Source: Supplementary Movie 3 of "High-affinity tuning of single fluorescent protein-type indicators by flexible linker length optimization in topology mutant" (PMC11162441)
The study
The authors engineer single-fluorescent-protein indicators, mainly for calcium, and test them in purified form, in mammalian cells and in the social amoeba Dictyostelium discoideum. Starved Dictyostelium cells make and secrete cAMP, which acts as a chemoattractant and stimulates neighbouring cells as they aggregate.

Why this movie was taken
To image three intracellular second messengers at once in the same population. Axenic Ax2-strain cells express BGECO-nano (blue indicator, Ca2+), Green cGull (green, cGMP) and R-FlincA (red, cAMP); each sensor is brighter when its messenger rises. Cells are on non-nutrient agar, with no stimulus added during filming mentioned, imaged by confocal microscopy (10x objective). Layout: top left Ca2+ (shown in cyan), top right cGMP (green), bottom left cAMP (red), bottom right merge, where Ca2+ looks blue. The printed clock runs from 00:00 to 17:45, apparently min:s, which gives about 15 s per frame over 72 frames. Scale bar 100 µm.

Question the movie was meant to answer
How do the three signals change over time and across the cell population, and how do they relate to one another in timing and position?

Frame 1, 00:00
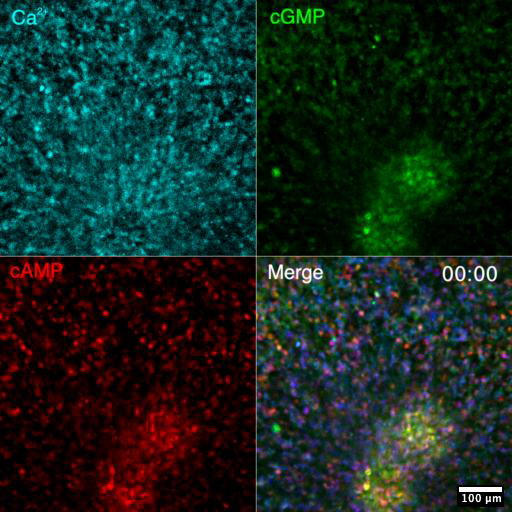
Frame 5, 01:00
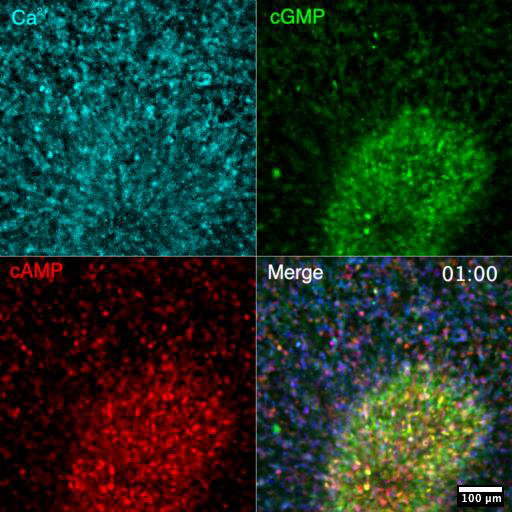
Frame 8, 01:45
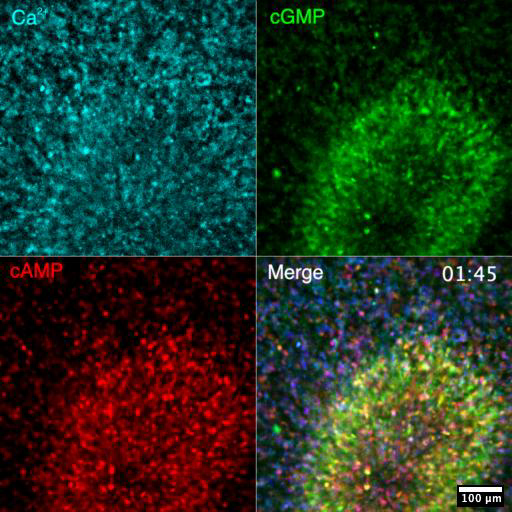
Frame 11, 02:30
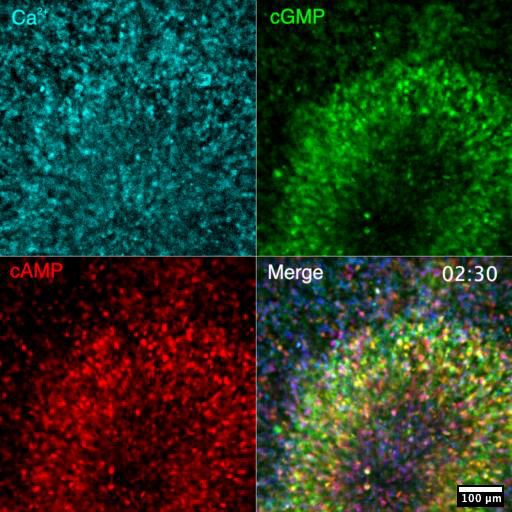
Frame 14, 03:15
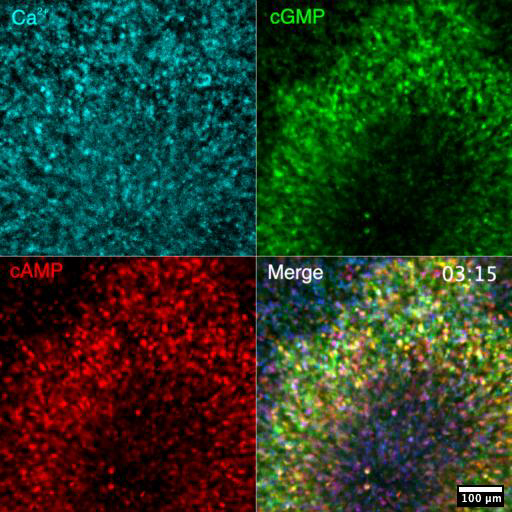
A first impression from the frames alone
The pacemaker changes from two cooperating foci to one dominant focus without changing its period. Seen: the first wave already has two lobes. The second starts at two spots about 130 µm apart (frames 24-27) and recovers from the same two (frames 33-36). The third starts as a near-circular disc beside the bright pair (frames 46-51), and the fourth starts at or next to the pair (frames 70-72). The interval stays near 5 min 45 s. Inference: one group may have entrained the other, or the upper group may have lost its ability to fire spontaneously, since in the third wave it still responds but only when the front arrives. A constant period despite the loss of one focus suggests the surviving focus already set the rhythm. Competition between centres is established in aggregation. A switch within one cycle, with all three messengers visible, is worth quantifying.

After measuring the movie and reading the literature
Amoeba waves go from two starting spots to one
In one sheet of starving amoebae, two successive signalling waves each began at two spots and the next wave began at one, but the spots had shifted between the first two waves and the first interval was longer, so this is not simply a fixed pair of sources losing one member at constant rhythm.

Limits first. This is one field with three full waves; the first begins before filming, the fourth has only three frames, and the other two movies cannot test repetition. No perturbation or single-cell tracking was possible, so the cause is untested.

Starving Dictyostelium cells relay pulses of cAMP outward from a source. The first reader saw two cooperating spots become one without a change in rhythm. The change from two spots to one is real: two origins in waves one and two, one in wave three.

In wave two, onset maps show spots about 131 µm apart in both cGMP and cAMP. The ground between them switches on later than either, so the upper spot fired before the front came, 1.08 frames (about 16 s) after the lower in cGMP. In wave three the old upper site lagged by 4.82 frames, and arrival on a ring was nearly equal in all directions. The same ring detects the upper spot in wave two.

Two parts fail. The spots were not the same: between waves one and two both origins shifted by 65-80 µm in all 12 settings, a control for the late start of the film left the maps unchanged, and local texture moved no more than a pixel. Nor was the interval constant: about 26 frames, then 23-24, by fall timing and by area. The third interval was 23.4, so the stated 5:45 fits only later cycles. At one fixed place the change was smaller, 24.5 to 23.3.

I infer that starting a wave is a passing state of local patches. Neither upper site (0 of 2) started the next wave. Against this, the lower origin stayed put between waves two and three, so wandering is not shown for every cycle. The reader's idea, that a faster source pre-empts a slower one, remains a serious rival. The interval did shorten, and the upper lobe was the brighter in the first frame, as if it had once led; fall and peak times instead put the lower spot ahead in both waves. Loss of firing ability is not needed.

The source paper reports only the order and position of the three signals; its Fig. 4 does not show origins. Circular waves from several variable sources at 5-9 min intervals are already described (PMC10027319), and dominance of faster centres is modelled (PMC6408547). What remains new is a small worked example in two sensors. Cells were on agar with caffeine, whose effect here is unknown.

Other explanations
Entrainment or pre-emption of a slower source by a faster one, as the first reader suggested (about 33%). For: focus interval shortens from about 26 to 23 frames as the second focus vanishes; in frame 1 the upper lobe is the brighter (110 against 92), which would fit an upper source that led and then fell behind. Against: fall and peak times put the lower focus about 1 frame ahead in wave 1 as in wave 2, so the lag does not clearly grow; the upper origin changes place; the wave-2 upper site fired early after 25.0 frames but not within the 27.3 before wave 3. Brightness also depends on expression.
Upper cells lost the ability to fire (about 5%). For: no early firing in wave 3. Against: no sustained upper group was shown; the site still responds.
Cells moved to the lower focus (<3%). Against: 0-1 px texture shift; single cells were not tracked.
Spiral or out-of-frame source (about 4%). Against: quiet centre in frames 22-23 and 45-46, and a disc in wave 3. Wave 1 lies close to the lower image edge, so not fully excluded there.
Display, drift or threshold artefact (<2%). Against: per-pixel relative thresholds, two sensors agree.

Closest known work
Nearest, PMC10027319 (opened): initial waves amalgamate from numerous circular patterns from spontaneously firing cells; firing is spatially variable and argues against pacemaker cells; clusters may act collectively; a cell meets circular waves from several sources at 5-9 min; faster patterns take over. Left as new: in the passages I read, no phase maps of two foci becoming one over successive waves, and not with cGMP and cAMP together.
PMC6408547 (opened): model in which denser areas become centres and higher-frequency centres dominate. Its centres are stable; here they shift once.
PMC8601469 (opened in passages): model; circular waves from groups of pacemakers.
Lee, Cox and Goldstein 1996 and Palsson and Cox 1996, cited in these, were not opened and may contain closer cases.

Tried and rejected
Not kept: constant period across all cycles; a recurring upper focus; cell migration to the pair. My own first wording, that the source moves each cycle, is withdrawn: the lower origin did not move between waves 2 and 3. A hidden early response at the upper site in wave 3 was tested and not seen (ring); the same ring detects the upper focus in wave 2. Truncation control for wave 1: minima unchanged. A second focus in wave 4, suspected by eye, was not separated. Growing lag is not settled: fall and peak times say steady, frame-1 brightness says the upper lobe was stronger. Ca2+ lag is too noisy. Intervals at remote points (21-28 frames) mix period with source position. Untested: effect of the caffeine in the agar, single-cell tracks, repeat fields.

